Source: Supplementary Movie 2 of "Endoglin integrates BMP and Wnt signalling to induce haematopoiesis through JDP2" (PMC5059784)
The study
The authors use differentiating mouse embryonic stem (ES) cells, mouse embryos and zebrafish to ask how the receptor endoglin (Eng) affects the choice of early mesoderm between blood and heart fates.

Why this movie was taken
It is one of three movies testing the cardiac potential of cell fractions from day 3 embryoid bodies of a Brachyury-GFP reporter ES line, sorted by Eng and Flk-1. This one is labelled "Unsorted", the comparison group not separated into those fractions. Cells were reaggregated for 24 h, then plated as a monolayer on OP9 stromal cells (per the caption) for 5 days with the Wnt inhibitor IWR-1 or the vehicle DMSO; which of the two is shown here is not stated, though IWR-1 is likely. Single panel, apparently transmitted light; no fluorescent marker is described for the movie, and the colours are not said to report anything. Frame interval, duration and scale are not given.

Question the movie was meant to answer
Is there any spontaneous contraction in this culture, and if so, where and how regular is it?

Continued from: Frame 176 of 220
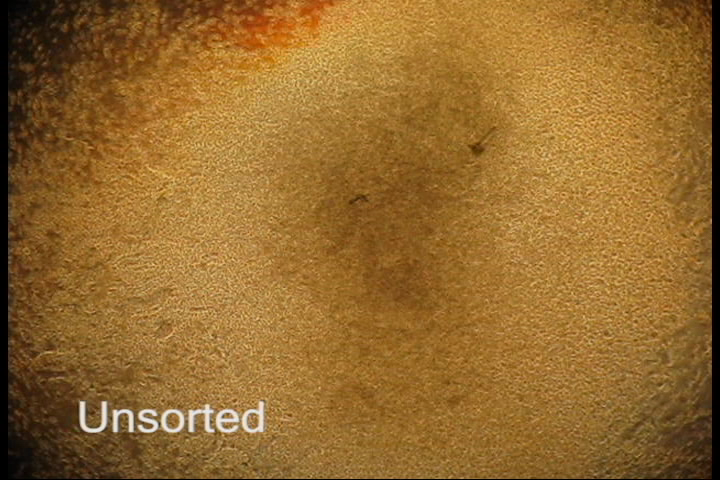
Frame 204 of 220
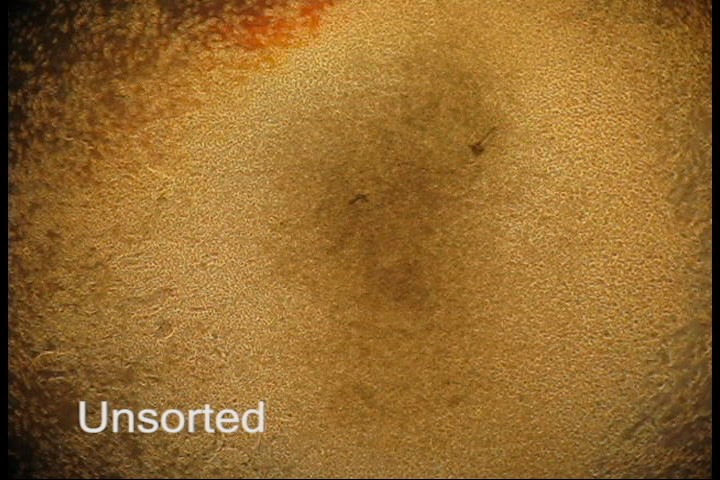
The sheet made no contraction across these 28 frame steps. The folds at the margin, the notch in their border and the pitted, finely grained cells beside them keep their spacing in every frame. Only fine texture varies, and no cells draw together or recoil, so the tissue here is resting or passive.

In other work, a single twitch of a human stem-cell-derived cardiomyocyte lasts about 0.2 to 0.3 seconds (PMC3356329). At ordinary video rate, which is still a guess, that spans several frames, so a strong beat would have displaced these folds over several frames in a row. The continuing stillness adds modestly to the case against an organised, regularly paced muscle patch in this field.

If IWR-1 was present, lowering Wnt signalling did not produce visible beating here. One plausible reason is that cardiac progenitors were diluted among other mesoderm, but silent or immature cardiomyocytes would look the same.

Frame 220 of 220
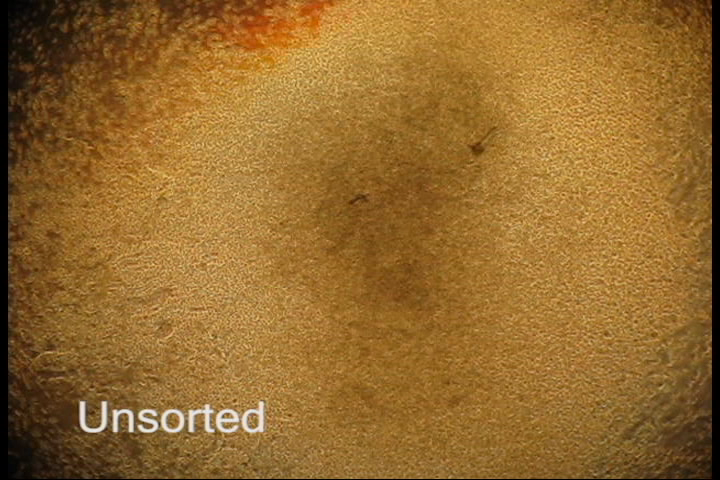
The sheet ended the recording with its cells arranged as they began, without a contraction. Along the darker flank, the bright strand, the rippled layer below it and the finely grained cells around them keep their spacing over these last 16 frame steps. The faint changes in grain have no shared direction, so no cells are pulling on their neighbours or letting them recoil.

For the movie's question, there was no spontaneous beat in this field, and so no site or rhythm to describe. The early slide and turn of the layer moved all of it together and was not a contraction. The simplest reading is that unsorted mesoderm, after five days on stroma, formed no muscle patch here large and coupled enough to move the layer. Non-cardiac cells diluting the progenitors could explain that, but so could immature sarcomeres, weak coupling or a pacemaker silent throughout a short recording. One unlabelled field cannot separate these, nor speak for the rest of the dish. Cardiac markers, calcium imaging and longer filming of several fields would.

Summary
Day 3 embryoid bodies contain mesoderm that can become blood, vessel or heart. In other work, Wnt signalling must fall for heart cells to form efficiently (PMC2886114). IWR-1 promotes this fall by stabilising Axin, which lowers active β-catenin (PMC5564614). Young cardiomyocytes that mature here would fire spontaneously, shorten with each calcium rise and, if coupled, tug rhythmically on attached cells.

From frame 1 to frame 220 the unsorted culture remained a nearly continuous, finely grained layer bordered by darker, ridged tissue. Between about frames 15 and 48 the whole layer slid and turned slightly as one piece, fastest at frames 31 to 32, and then settled. Cells kept their spacing while this happened, so the dish or camera moved and the tissue did not contract. Afterwards nothing moved toward a focus or recoiled. Fine outlines flickered by a percent or two in different places in different frames, which is video fluctuation. A one-way outward creep of less than half a pixel around the darker centre never reversed, and may be focal drift. The cells did not visibly migrate, so the recording probably covers a short real time. The layer was either resting or without organised muscle.

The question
There was no spontaneous contraction in this field, so there is no beating site or rhythm to describe. Following local displacement through all 220 frames, the early rigid movement aside, gave no recurring or isolated tug; once the view settled, no part of the layer jumped by more than about a tenth of a pixel. The same measure in the companion Eng-positive, Flk-1-negative culture showed clear local beats of about one pixel every 17 to 18 frames, each about six frames long. It also found weak local movements, about a third as large and every 49 frames or so, in the Eng-negative, Flk-1-negative culture, whose origin is unclear. A comparable beat in the unsorted field would therefore have been seen. Twitches too small to move the layer, or a pacemaker silent for longer than the recording, are not excluded. Nor does the movie show that cardiomyocytes are absent, or describe the rest of the dish. Because the treatment is not stated, the stillness cannot be assigned to IWR-1 or DMSO.

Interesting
The layer is uneven: fine-grained cells give way to ridged or rounded tissue at the margins. This could mark reaggregate-derived colonies on stroma, though defocus and shading contribute, and the companion cultures darken at the same edge of the field. Confidence that they are distinct cell types is low. Focal stacks, a label carried only by the ES-derived cells, and cardiac troponin T staining would test it.

A persistent, differently tinted patch lies within the darker flank. Haemoglobin in erythroid cells would be a natural thought, since unsorted mesoderm can make blood, but a similar patch sits beside the dark edge in both companion cultures. Edge optics or medium therefore explain it better. Confidence in haemoglobin is very low. Benzidine or globin staining, and moving the dish under the same optics, would settle it.

The whole layer stays free of local movement, including cells that would be pulled by a neighbouring beat. Cardiac cells may be absent, or diluted and uncoupled among other lineages. I am confident of the stillness, but not of its cause. Calcium imaging, electrical pacing and connexin 43 staining would distinguish silent from missing muscle.

